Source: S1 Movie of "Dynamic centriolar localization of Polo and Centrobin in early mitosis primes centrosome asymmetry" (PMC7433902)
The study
The authors use super-resolution and live imaging of larval neuroblasts (neural stem cells, which divide into a neuroblast and a smaller ganglion mother cell, GMC) to ask how a cell's two centrosomes become different from each other, and whether this affects their activity as microtubule organizing centers (MTOCs).

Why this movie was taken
It is the wild-type control for movies in which centrosomal proteins are mislocalized. A live larval neuroblast in a dissected brain expresses YFP::Cnb (green), a Centrobin fusion used as a centriolar marker, and mCherry::Jupiter (white), which labels microtubules and is driven by the neuroblast-specific worGal4. Single merged panel, spinning-disc confocal. Red arrow: centrosome inherited by the neuroblast; blue arrow: centrosome inherited by the GMC. Clock in hh:mm, from 00:00 (telophase) to 01:06; 23 frames, so about 3 min apart. Scale bar 3 µm.

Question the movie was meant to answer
In a normal neuroblast, where are the two centrosomes, and when does each organize microtubules, between one division and the next?

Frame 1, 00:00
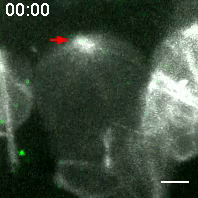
A larval neuroblast divides asymmetrically along its apical-basal axis, renewing itself and budding off a small GMC at its basal side. Its interphase MTOC normally persists at the apical cortex, which helps keep successive spindles on the same axis. Earlier work shows that the centrioles inherited by the neuroblast separate soon after division. The daughter-centriole centrosome, rich in Centrobin, retains pericentriolar material and microtubules and stays apical. The mother-centriole centrosome sheds that material and wanders, first apically and then more basally; as mitosis approaches it settles at the basal side, regains activity there and goes to the GMC (PMC5419478). YFP::Cnb should therefore mark the two unequally, while mCherry::Jupiter reports where microtubules gather. This control tests when and where each becomes active.

Here the neuroblast is finishing division. One dense microtubule aster sits against the apical cortex, with weak Cnb signal in it, so the inherited centrosome is still a strong MTOC. At the opposite side, a narrow Jupiter-labelled bundle aligned with the division axis is probably the central spindle remnant, being compacted toward a midbody at the GMC boundary. The rest of the cytoplasm holds few organized microtubules, as expected once the spindle has been dismantled. No second centrosome is resolved; the pair has probably not yet separated, or one lies out of focus.

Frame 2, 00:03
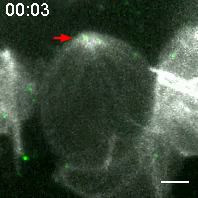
The neuroblast is leaving mitosis, and its apical centrosome is probably scaling down from a mitotic aster toward an interphase MTOC. Jupiter-labelled microtubules still gather at the apical cortex, but as a paler, more diffuse cap, as expected when falling mitotic kinase activity lets pericentriolar material shrink. A small focus shift could also contribute.

Two Cnb puncta, roughly 1.5 µm apart, now lie within this cap. They may be the inherited centrioles beginning to separate, which the previous frame did not resolve. With both inside the same microtubule cloud, this frame shows no difference in their activity. A fainter Cnb speck farther along the cortex has no aster and cannot yet be assigned to a centrosome.

Toward the GMC, the presumed central spindle remnant has faded and looks somewhat shorter, consistent with its microtubules being disassembled as cytokinesis ends. The rest of the neuroblast cytoplasm still has little microtubule organization, so the apical cortex remains its only evident MTOC.

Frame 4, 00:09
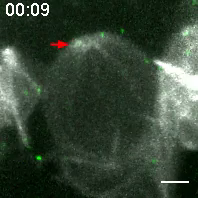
The two Cnb-marked puncta move apart along the apical cortex, as expected if they are the neuroblast's two centrosomes disengaging after mitosis. If these are the same two puncta throughout, their spacing grows from about 1.6 to 2.7 µm in six minutes.

A difference in activity may be starting. Jupiter-labelled microtubules stay densest around the arrowed centrosome, the one the neuroblast will keep, while the other punctum now sits at the cap's thinner edge, in about half as much Jupiter signal and without an aster of its own. Loss of pericentriolar material by a mother centrosome would explain this, but Cnb does not support that identity. In earlier work Centrobin is specific to the daughter centriole (PMC10074082). Here the arrowed punctum starts with about twice the Cnb signal of the other, yet by 00:09 the aster-poor punctum is the stronger one. It may therefore be a centrosome still carrying Cnb, or an unrelated speck. Similar Cnb specks with no aster lie at or just outside the cell edge and may belong to neighbouring cells.

The whole cap has also become fainter and more spread out, consistent with continued scaling down to an interphase MTOC. At the basal side, the presumed central spindle remnant has thinned further, while microtubules outline the neuroblast–GMC boundary, fitting late cytokinesis.

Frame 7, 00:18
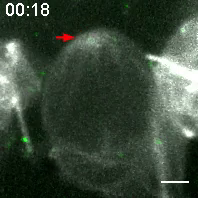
The neuroblast keeps a single apical MTOC as it settles into interphase. Jupiter-labelled microtubules still gather most densely around the arrowed, Cnb-positive centrosome, and none form a separate aster elsewhere in the cell. Sustained pericentriolar material on this centrosome probably maintains the array; in earlier work, Polo kinase activity supports this on the daughter centriole.

The presumed second centrosome stays at the edge of the cap as a Cnb punctum without its own aster. Separation has paused: the spacing stays at roughly 2.5–2.9 µm, so the earlier widening did not continue. Late in the interval both puncta shift more than 1 µm together along the apical side, while the cell outline does not follow, which suggests movement of the shared cap or slight cell rotation rather than further separation. Moving with the cap favours this punctum being a real centrosome. Its Cnb is nevertheless as strong as the arrowed one's, and about twice as strong at 00:15, so Cnb does not single out the active centrosome here. The difference in microtubules remains suggestive, because the outer punctum still lies in the thinner part of a shared cap.

At the basal side, the presumed central spindle remnant has nearly disappeared, while the neuroblast–GMC boundary persists, consistent with cytokinesis finishing.

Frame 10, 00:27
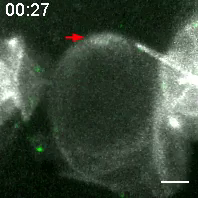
The neuroblast keeps its one apical MTOC through early interphase. Jupiter-labelled microtubules still concentrate beside the arrowed centrosome, now as a flatter crescent against the apical cortex. Nothing elsewhere in the cell forms an aster, so the array is being maintained rather than rebuilt. The crescent's shift is mostly explained by the whole cell moving the same way. The microtubule-poor interior looks rounder and is probably largely the re-formed nucleus, which may confine the array to a thin cytoplasmic layer, although no nuclear marker tests this.

The presumed second centrosome was still about 2.8 µm from the arrowed one at 00:21, but then faded and cannot be identified now; the arrowed Cnb signal also became very faint. Movement out of focus or weak labelling is as likely as Cnb loss. A Cnb speck beside a neighbour's bright process was already there at 00:18 and so is not clearly the missing centrosome.

Basally, the central spindle remnant is no longer distinguishable, and the notch beside the GMC has smoothed out, consistent with the daughters reshaping after cytokinesis.

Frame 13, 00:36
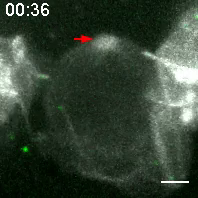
The neuroblast is drawing its apical microtubules into a tighter array while still keeping a single clear MTOC. Over nine minutes the Jupiter-labelled crescent shortens from about 4.2 to 2.7 µm, not steadily, because it lengthens again briefly at 00:33, and becomes a rounded, dense focus beside the arrowed centrosome. The total Jupiter signal at the apical pole hardly changes while its peak rises slightly, so the centrosome is probably gathering existing microtubules more tightly rather than adding many. This could be an early step toward mitosis, but the large microtubule-poor interior persists and no spindle is forming, so the cell still appears to be in interphase. A change of focal plane could sharpen the array too. Its Cnb signal is now too weak to resolve.

The second centrosome remains unidentified. At 00:30 a Cnb punctum lies at the apical cell edge, about 2 µm from the centre of the crescent, where the earlier partner might be; but similar specks lie just outside the cell at 00:27 and 00:33, so it may not belong to this cell. A faint Cnb speck along the lateral side, present at 00:27, appears to move about 2 µm apically, if it is the same speck throughout. It has no aster, as expected of an inactive mother centrosome, but its origin is untraced. The thin Jupiter-labelled line near it probably follows a cell boundary.

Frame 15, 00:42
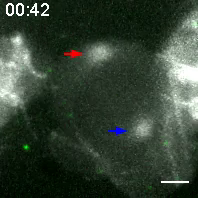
The neuroblast now has two MTOCs, so its second centrosome has probably matured for mitosis. At 00:39 a faint, ill-defined Jupiter cloud marks this centrosome at the lateral edge, hard to separate from neighbouring bright cells. By 00:42 it is a compact aster about 2 µm wide in the basal half, roughly 9 µm from the apical one. If both are the same centrosome, it travelled about 4 µm in three minutes, only a small part of it explained by whole-cell movement. Rising mitotic kinase activity, including Polo, probably reloads pericentriolar material; entry into the focal plane could exaggerate the suddenness.

The apical aster persists and has become rounder. The space between the asters remains microtubule-poor, without a spindle, which fits prophase with the nucleus still excluding microtubules.

The Cnb speck I considered at 00:36 lies on the opposite side and still lacks an aster, so it was probably not the second centrosome. Cnb is not clearly resolved in either aster.

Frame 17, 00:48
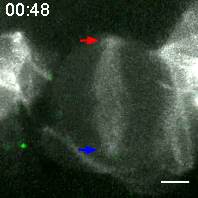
The neuroblast has entered mitosis, and its two centrosomes now form the poles of one bipolar spindle. They align first: by 00:45 the line between the asters has swung about 23° toward the apical-basal axis, and their spacing falls from roughly 9.4 to 7.6 µm. Both asters move, each by about 2–2.5 µm. The basal one mainly shifts sideways, while the apical one leaves its place beneath the cortex and sinks inward: the gap between it and the apical cell edge roughly doubles, from about 1.4 to 2.9 µm, with cytoplasm showing in between. Weak Jupiter signal now enters the region that had been free of microtubules, suggesting that the nuclear envelope is opening to tubulin; microtubules meeting there may be drawing the asters together.

By 00:48 a continuous spindle about 12 µm long joins the poles, probably in late prometaphase or metaphase, though no chromosome marker confirms this. The apical pole is back within about 1.2 µm of the cell edge. Opposing motors and microtubule growth probably push the poles apart, while cortical Pins–Mud–dynein, known from other work, could pull the apical pole back and hold the axis. Tilt out of focus could explain part of the length change.

The apical pole carries a broader microtubule cap against the cortex than the narrower basal pole, hinting at unequal asters. A faint Cnb speck just beyond the basal pole may be its centriole.

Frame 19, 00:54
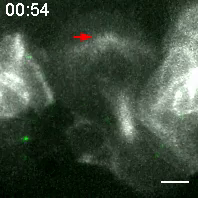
The neuroblast passes through anaphase into telophase, converting its spindle into a midzone bundle as it divides again. By 00:51 the poles have moved from about 12 to 13 µm apart while the spindle between them thins, as expected when kinetochore fibres shorten and midzone motors slide antiparallel microtubules.

By 00:54 a dense Jupiter-labelled bundle about 5 µm long remains in the basal half. It is probably the central spindle, being compacted by the constricting ring. Its basal offset, with the cell narrowing around it, fits a small GMC forming below.

Apically, the neuroblast-inherited centrosome still organizes a broad microtubule arc, now capping a rounded, microtubule-poor area that is probably the re-forming nucleus. The GMC's centrosome no longer shows a distinct aster; it may be losing activity or out of focus. This arrangement resembles 00:00, suggesting a cycle of roughly 54 minutes.

The Cnb speck I linked to the basal pole at 00:48 does not stay with it at 00:51, so that assignment is doubtful.

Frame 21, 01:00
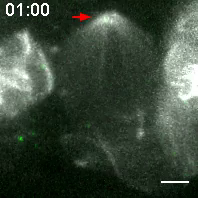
The neuroblast is finishing cytokinesis while its inherited centrosome stays on as the apical MTOC. The central spindle shrinks quickly: by 00:57 the dense bundle has become a thin strand with a bright basal knot, and by 01:00 mostly the knot remains. This is probably a midbody at the neuroblast–GMC boundary, formed as the contractile ring packs antiparallel microtubules together while those on either side disassemble.

Apically, the broad Jupiter arc gathers into a compact focus at 00:57, then becomes a bright cap against the cortex, with a Cnb punctum now visible inside it. Retained pericentriolar material would explain this persistence, though better focus may add to the brightness. The aster also returns to the cortex. At 00:54 and 00:57 a layer of cytoplasm roughly 2–3 µm thick separates it from the apical cell edge; by 01:00 the gap is about 1.4 µm. The aster moves outward by about 2 µm after 00:57, farther than the cell edge does, so it is not simply carried by the neuroblast reshaping after constriction. Cortical pulling on its astral microtubules is a likely but untested cause.

No separating second centriole is resolved yet, and no GMC aster is visible. The narrow bundle at 00:57 resembles 00:00 more closely than 00:54 did, so the cycle may be nearer 57 minutes.

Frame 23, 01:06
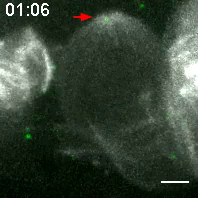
The neuroblast is returning to interphase with its inherited centrosome still its only evident MTOC. The Jupiter cap dims and spreads along the apical cortex, much as after the first division, probably because falling mitotic kinase activity lets pericentriolar material shrink. One Cnb punctum stays in place within it, so the array weakens without the centrosome leaving the cortex.

Basally, the midbody-like knot fades by 01:03 and its thin strand tilts; by 01:06 only faint patches remain near the neuroblast–GMC boundary, consistent with late cytokinesis. The apical side rounds from a cone into a dome around a microtubule-poor interior, probably the nucleus.

No second Cnb punctum separates within the cap, although two were resolved at the comparable stage earlier; it may be unseparated or out of focus. No GMC aster is visible. Across the cycle, the apical centrosome stays active, whereas the second is a clear MTOC only from about 00:42, shortly before the spindle forms.

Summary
A neuroblast divides repeatedly along one apical-basal axis, keeping one centrosome and giving the other to a GMC. At 00:00 it is finishing a division, with a strong apical microtubule aster and a shrinking bundle, probably the central spindle. From 00:03 the aster softens into a cap. Two Cnb puncta within it, possibly the inherited centrioles, separate from about 1.6 to 2.7 µm by 00:09. The outer one has no aster of its own, although its Cnb is as strong as the other's from 00:09, and it is lost after 00:21–00:24.

The apical centrosome stays the only evident MTOC through interphase and draws its microtubules into a compact focus by 00:36. A second aster, faint at 00:39, is clear basally by 00:42. Rising mitotic kinase activity probably drives this maturation. At 00:45 the two asters align and draw closer, the apical one sinking away from the cortex, and by 00:48 they form the spindle poles. Anaphase begins around 00:51 and telophase follows at 00:54, the basal offset fitting a small GMC. The apical aster is back at the cortex by 01:00, and by 01:06 its cap is relaxing again, after a cycle of roughly 54–57 minutes.

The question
The movie answers this partly. It is clear for the neuroblast-inherited centrosome, which stays on the apical side and organizes microtubules throughout, dimming after mitosis (00:03–00:27) and concentrating before the next one (00:36). It lies close beneath the cortex in interphase but not at every stage of mitosis. The GMC-inherited centrosome becomes a clear MTOC only at 00:42, in the basal half, and then forms the basal spindle pole (00:45–00:51).

Its earlier position is less certain. It may start beside its partner (00:03–00:21), but its path from there to the lateral edge at 00:39 is not traceable. Inactivity in that gap is inferred from the absence of an aster, so an out-of-focus one remains possible. Cnb does not identify mother and daughter here: it is weak, the aster-less punctum is not the dimmer one, and similar specks lie outside the cell.

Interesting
1. The apical array compacts between 00:27 and 00:36, before the second aster appears, while the total Jupiter signal at the apical pole barely changes. Microtubules may be gathered more tightly before the centrosome nucleates more of them. Confidence is low to moderate, since focus could contribute. Imaging γ-tubulin or Cnn with a cell-cycle marker in full volumes would test it.

2. The division axis recurs: the telophase bundles at 00:00 and 00:54 differ by only about 7°, even though both asters move by 2–2.5 µm during the 00:45 alignment, so the apical aster is not a fixed anchor. The cortex may store the axis instead, and the last-born GMC is a known cue for it (PMC6138640). Confidence is moderate for the axis and low for its source, from one cell in projection. Ablating the GMC or the apical aster before alignment would test it.

3. The apical aster leaves the cortex twice: the gap to the apical cell edge is about 1.4 µm in interphase, 2.9 µm at 00:45 and 2–3 µm at 00:54–00:57, returning to 1.2–1.4 µm by 00:48 and 01:00. Its cortical anchoring may be released as the spindle forms and again in telophase, then restored. Confidence is moderate, because a neuroblast expressing Asl::GFP from the same study also shows an inset apical aster in prophase and telophase, but the cell edge is faint and focus may contribute. A membrane marker, with and without dynein inhibition, would test it.

